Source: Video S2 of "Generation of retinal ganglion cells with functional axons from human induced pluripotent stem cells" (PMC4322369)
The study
The authors differentiate human induced pluripotent stem cells (line 409B2) toward retinal ganglion cells, first as floating 3D aggregates and then attached to a coated dish with BDNF, and examine the cells and the processes that grow from the edge of the attached clump.

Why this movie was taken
It belongs to the tests of axonal transport. Cholera toxin subunit B conjugated to Alexa Fluor 555 (shown in orange-yellow), a transport tracer, was injected into the marginal region of the clump, and axons were filmed by time-lapse on a DeltaVision system. Videos S2 and S3 are cited together for the experiment with 1 mM colchicine, a microtubule-disrupting drug; it is unsure whether this file shows the culture with the drug or a comparison without it. Single fluorescence panel; the printed clock runs from 0 to 89.6 s over 113 frames, about 0.8 s apart. Scale bar 25 µm. The direction toward the clump is not labelled.

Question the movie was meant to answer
Does the tracer signal move along the axons under this condition, and if so, in which direction and how fast?

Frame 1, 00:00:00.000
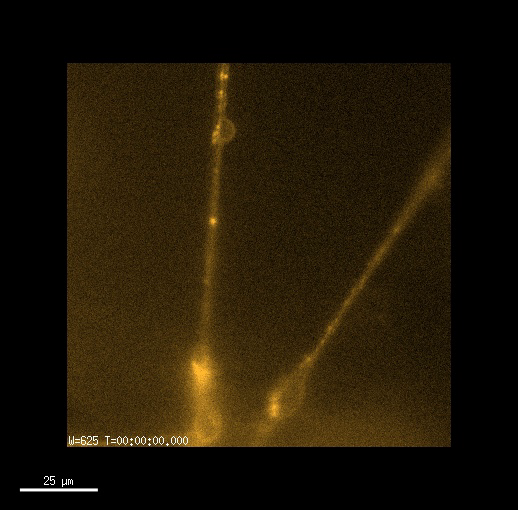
Two long, thin neurites, probably axons or small bundles of retinal ganglion-like cells, carry cholera toxin B in this culture. The B subunit is known to bind GM1 ganglioside on the plasma membrane and enter by endocytosis. Its vesicles then ride microtubules: in axons, whose plus ends face the tip, kinesins carry cargo outward and dynein carries it back toward the soma. Colchicine binds tubulin and blocks its assembly, so as microtubules are lost, both directions should fail. The test is whether tracer-filled carriers still travel, though we don't know whether this culture received the drug.

At time zero, both neurites are continuous and labelled. One holds discrete puncta, probably endosomes or clusters of them: several near a rounded, rim-labelled swelling on its side, and a solitary one farther along. The swelling could be a varicosity, a membrane bleb or an attached cell fragment. The other neurite has fainter, more even label with a few small spots. Each widens at one end into a body holding a concentrated tracer deposit, perhaps a soma with perinuclear endosomes or Golgi, which would place the clump on that side, but this is a guess. A single frame cannot tell moving cargo from stalled cargo.

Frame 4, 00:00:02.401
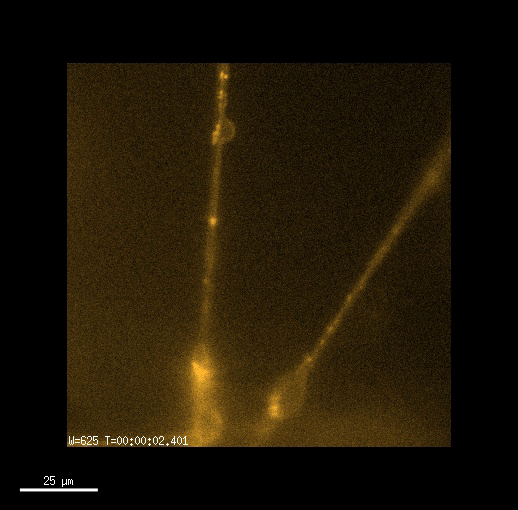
Most of the resolvable cargo holds its place over these 2.4 s. A carrier in fast axonal transport, typically about 1 µm/s in other neurons, would have moved roughly 2.4 µm, enough to see here. Yet the solitary cholera toxin B punctum on the brighter neurite, the puncta beside its rounded swelling and the deposits in both bodies stay put. The three small spots nearest the body on the fainter neurite, at its neck and about 7 and 12 µm beyond it, also hold their positions. These may be paused or tethered endosomes, or tracer at the surface.

Farther along that fainter neurite, about 22 µm beyond the neck, a faint spot shifts by about 1 µm away from the body. It could be a motor-driven vesicle starting a run, since the spots on either side of it do not move with it. One micrometre is close to the noise, however, so its direction and speed remain unproven. Stationary puncta do not show that colchicine has acted: endosomes often pause in untreated axons, and the neurites' unbroken outline says little about the microtubules inside.

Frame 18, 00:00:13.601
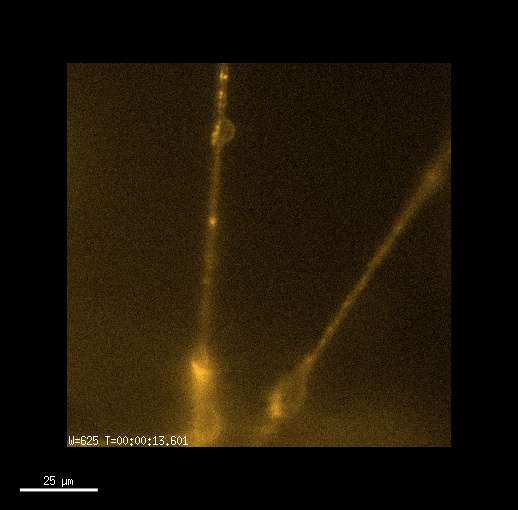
The brighter neurite's cholera toxin B cargo stays parked over these 11.2 s, long enough for a carrier at 1 µm/s to cover about 11 µm. Its solitary punctum, the cluster beside the rounded swelling and the spots farther along keep their places within about 0.3 µm, so their net speed is near or below 0.03 µm/s. These endosomes are probably tethered or without productive motor pulling, though surface-bound tracer would also stay put.

The fainter neurite is less still. Its neck spot and the spots about 7 and 12 µm beyond it hold position. The spot about 22 µm out, which had shifted outward, goes on to about 2 µm from its starting place by 6 s and comes back by about 10 s. Such a reversal would suit a vesicle carrying both kinesin and dynein, or one jostling on a tether. Nearer the body, a weak patch of tracer between the neck spot and the next spot creeps outward from about 5 s, gaining roughly 2 µm by 13 s. It is faint, but it keeps one direction, which flicker alone would not do. Movement over this short a path cannot yet give a reliable transport speed.

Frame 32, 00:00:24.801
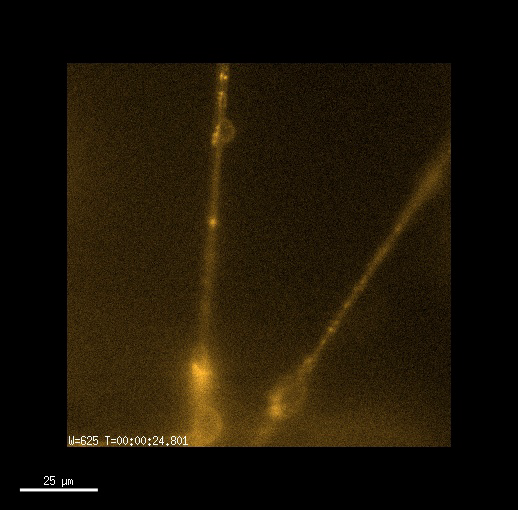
The fainter neurite now shows directed transport. A small cholera toxin B carrier runs outward from about 5 µm beyond the neck, passes the parked spot at 7 µm and reaches the one at 12 µm by about 23 s. It covers some 7 µm at 0.6–0.8 µm/s, slightly below the 1 µm/s typical of fast transport in other neurons. The 12 µm spot then brightens by nearly half while its neighbours do not, so the carrier has probably stopped or docked there; refocusing would have lifted the neighbours too. From about 20 s another faint carrier creeps outward at about 0.4 µm/s, some 26 µm beyond the neck. Both leave the body, so if that body is the soma the runs are anterograde and kinesin is the likely motor. Microtubule tracks must still work over at least part of this neurite.

On the brighter neurite, the solitary punctum and the cluster beside the swelling stay within about 0.5 µm. Two neighbouring neurites in one culture therefore differ: one moves small carriers while its larger puncta stay parked, the other moves nothing I can resolve.

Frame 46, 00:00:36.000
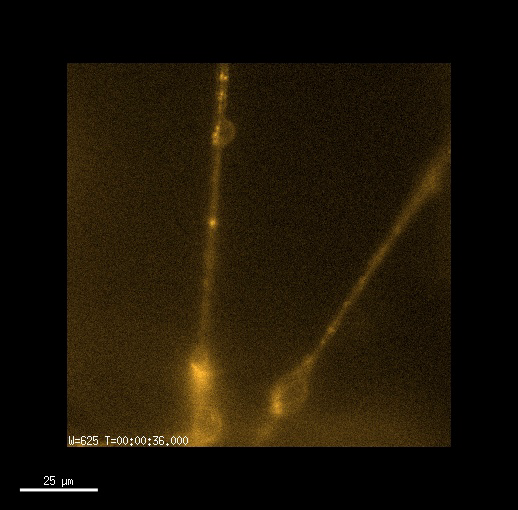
The fainter neurite carries cargo in both directions. Between about 29.5 and 33.5 s a small cholera toxin B carrier runs toward the body, from about 16 to 12 µm beyond the neck, at roughly 1.1 µm/s. That direction and speed suit dynein if the body is the soma. It ends at the bright 12 µm spot, which stays bright throughout, so this spot acts like a stopping place where carriers meet, perhaps a cluster of endosomes or a break in the tracks. Farther out, from about 31 s, a weaker patch drifts away from the body at about 0.6 µm/s; it is near the limit of detection.

On the brighter neurite, the solitary punctum has stayed within about 0.5 µm of its place for 36 s, and the main puncta near the swelling also hold, which suggests anchoring or surface-bound tracer.

In the fainter neurite's body, the rim surrounds a dimmer oval interior, perhaps a nucleus with Golgi or endosomes beside it, which modestly supports a soma. But a faint strand continues past the body, so it may be a cell lying along a process, and which way the clump lies stays a guess.

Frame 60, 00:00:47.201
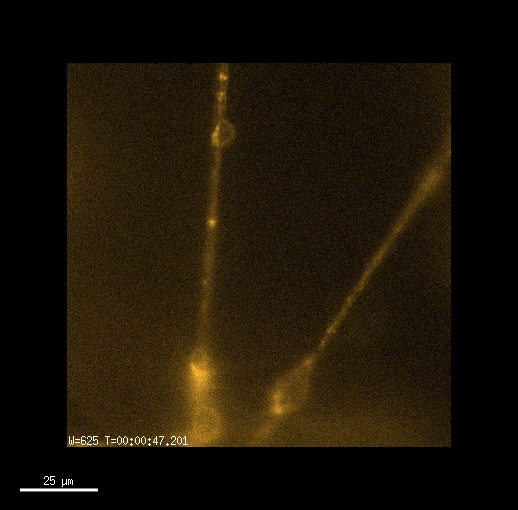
Carriers leave the stopping place on the fainter neurite. Its 12 µm spot loses almost half its contrast from about 38 s, just as a small cholera toxin B carrier moves outward from it, covering about 5 µm by 41 s at roughly 1.5 µm/s. A second follows from about 43 s over nearly the same path. The timing suggests part of the stored cargo was released, although overlap with the parked spot hides the moment of detachment. The spot about 22 µm beyond the neck also moves: it runs roughly 3 µm outward between 40 and 45 s, at up to 1 µm/s, then starts back. Runs, pauses and a reversal in one stretch are what opposing kinesin and dynein produce in other systems.

On the brighter neurite, the solitary punctum, the two farthest spots beyond the swelling and a faint spot between the solitary punctum and the body stay within about 0.6 µm for 47 s, so these endosomes are anchored, or the tracer is at the surface.

The deposit in the fainter neurite's body spreads along the rim at its lower end while the body broadens near its neck. The cell may be rounding slightly, though focus drift could contribute.

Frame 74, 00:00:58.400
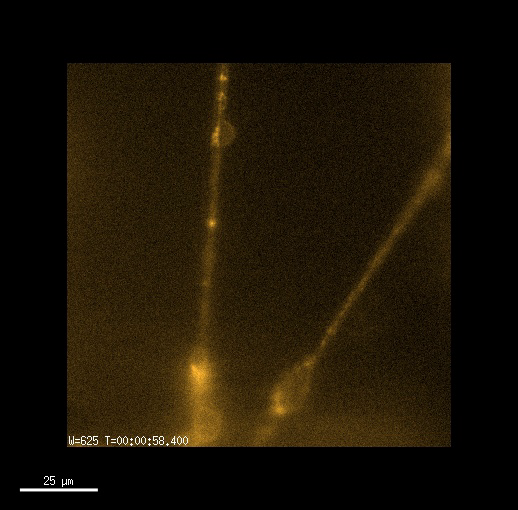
The fainter neurite keeps moving small cholera toxin B carriers. The spot about 22 µm beyond the neck completes its return by about 49 s, then sets out again and is about 2.5 µm farther from the body by 56 s, so it shuttles over the same few micrometres instead of leaving. Beyond it, a faint patch travels outward by roughly 8 µm between 47 and 54 s at about 1 µm/s, weak but held to one line. Another carrier appears about 15 µm beyond the neck at 55 s and begins to move outward. Most of the movement is away from the body.

Near the field edge, just beyond that neurite's distal widening, signal also rises from about 54 s. The patch is diffuse and cut off by the edge, so cargo entering from outside, a shift of the process and refocusing are all possible, and it gives no direction.

On the brighter neurite, the solitary punctum, the faint spot between it and the body, and the farthest puncta have crept about 0.6 µm toward the body. The swelling has crept equally far, so this is drift of the field or the whole neurite, not transport.

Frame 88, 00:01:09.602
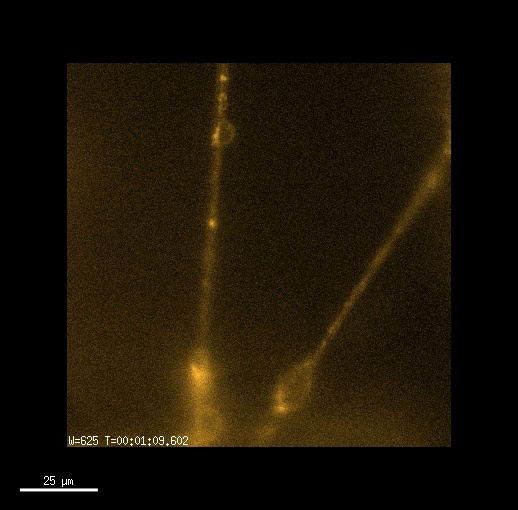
Two carriers on the fainter neurite travel in opposite directions through the same stretch. One moves outward from about 15 to 20 µm beyond the neck between 55 and 61.5 s at about 0.9 µm/s. The other leaves a place about 24 µm out near 61 s and moves toward the body, reaching about 17 µm by 69 s at a similar speed, though it is hard to follow after 66 s. In an axon of uniform microtubule polarity this means kinesin and dynein are both at work, with the tracks intact over this stretch. The spot 12 µm out holds its place, so parked and moving cargo coexist.

At the same neurite's far end, label tightens into a small spot at the field edge. Inside the widening a diffuse patch brightens and begins to edge toward the body. It is too broad to call a vesicle, and a change of shape or focus could explain it.

On the brighter neurite, the solitary punctum has crept about 0.8 µm in 70 s along with the swelling, so it remains anchored or surface-bound. The swelling and the fainter neurite's body show clearer rims around dim interiors, consistent with membrane-bound tracer.

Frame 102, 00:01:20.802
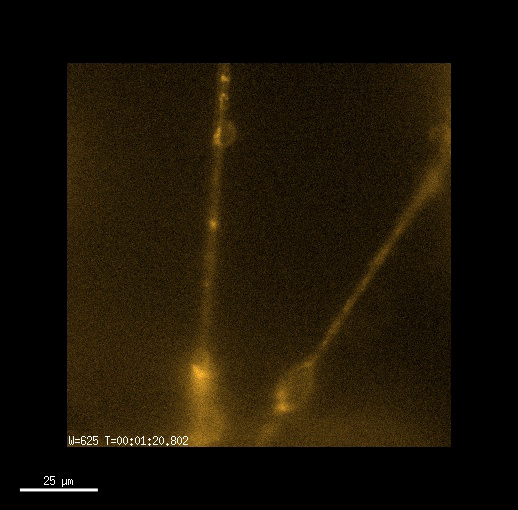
Resolvable runs on the fainter neurite become scarce in these 11 s. The spots at its neck and 7 and 12 µm beyond stay in place, and the one about 22 µm out breaks into flickering patches without a clear path. Transport may really be slowing, but the label has also dimmed and the neurite is slightly less sharp, so small carriers would be harder to detect.

At the far end, the diffuse patch inside the widening slides about 3–4 µm toward the body by 77 s, then spreads out and fades. This is slower than the small carriers, about 0.4 µm/s, and could be a large membrane-rich organelle, a moving bulge of the process or a focus effect. Beside the process, a rounded, rim-labelled outline comes into view at the field edge and is plain by about 78 s. It lies off the neurite's axis, and is probably a membrane bleb or an attached fragment.

On the brighter neurite, the solitary punctum, the fainter spot near it and the cluster beside the swelling all shift sideways by about 0.4 µm, as do the deposits in both bodies. A shift shared by separate cells is drift.

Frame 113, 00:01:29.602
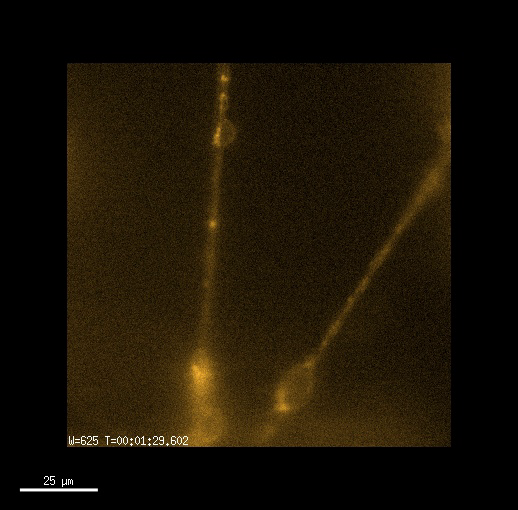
The recording ends with little transport left to resolve. On the fainter neurite, part of the spot 12 µm beyond the neck separates from it and sits about 1.5 µm farther from the body, where it parks. The remaining beads along the shaft do not advance. Whether carriers have stopped or only become too faint cannot be told, since the tracer has dimmed through the film.

On the brighter neurite, the solitary punctum, the fainter spot between it and the body, and the two farthest puncta hold their places. Over nearly 90 s their net shift is 0.8–0.9 µm, shared with the swelling, so true movement along the axon is close to zero. These puncta are probably anchored endosomes or surface tracer.

The body on the fainter neurite is broader near its neck than at the start, and its deposit lies nearer the middle, so the cell is changing shape. The rounded patch beside that neurite's far end shows a rim at 82–84 s, then slips about 2 µm toward the field edge while the neurite stays put, so it is probably a bleb or a loosely attached fragment, not cargo inside the axon.

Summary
Cholera toxin B is known to bind GM1 ganglioside and enter by endocytosis; in axons, kinesin and dynein then carry its vesicles along microtubules. Here two neurites of retinal ganglion-like cells, probably axons or bundles, behave differently. The fainter one transports small carriers both ways for about the first 70 s. One runs outward to a parked spot 12 µm beyond the body's neck (about 12–23 s), and that spot brightens. An inward run reaches it at 29–34 s, and more carriers leave it outward from 38 s, as it dims. Two others travel in opposite directions through the next stretch at 55–69 s. A spot about 22 µm out shuttles over a few micrometres. Larger spots stay parked. On the brighter neurite, the puncta creep only 0.8–0.9 µm in 89.6 s, shared with the swelling, so this is drift; they are probably anchored or surface-bound. After about 70 s no clear run is resolved, as the label also dims.

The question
Yes, tracer moves along at least one axon, in both directions. Outward runs (away from the body) are more frequent: about 0.6–0.8 µm/s at 12–23 s, 0.9 µm/s at 55–61 s, and possibly 1.5 µm/s at 38–41 s. Inward runs go at about 1.1 µm/s at 29–34 s and 0.9 µm/s at 61–69 s, the latter hard to follow at its end. In cultured hippocampal axons, fast cholera toxin B carriers reach 1.0–2.5 µm/s, while most carriers in resting axons look stationary (PMC5427517), so slower runs beside parked puncta are not abnormal. If the body is the soma, outward is anterograde; the strand beyond it leaves this open. Microtubule tracks therefore probably still worked in the fainter neurite. On the brighter neurite, carriers of similar strength between the swelling and the body should have been detectable, and none was. The companion Video S3 shows what is almost certainly the same two neurites, with a spherical body, ring-like swellings and no run above noise. So this film was probably taken before colchicine or early in its action, and S3 later; neither film is labelled.

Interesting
First, one spot brightens as a carrier arrives and dims as others leave, like a stopping place. It could mark a microtubule gap or an endosome cluster. Moderate confidence; imaging tubulin with tracer at higher resolution would test it.

Second, two neighbouring neurites differ, one moving and one still. The brighter has a rim-labelled swelling with puncta clustered where it joins, which may mark a stressed axon or a local block. Low to moderate confidence; surface quenching or acid stripping would separate surface tracer from stalled endosomes.

Third, the fainter neurite's body broadens near its neck, from about 9 to 12 µm, while its deposit moves nearly 3 µm toward the middle. This may be early rounding, since the body is spherical in S3. Low confidence, because focus also changes; z-stacks before and after the drug, with a vehicle control, would settle it.

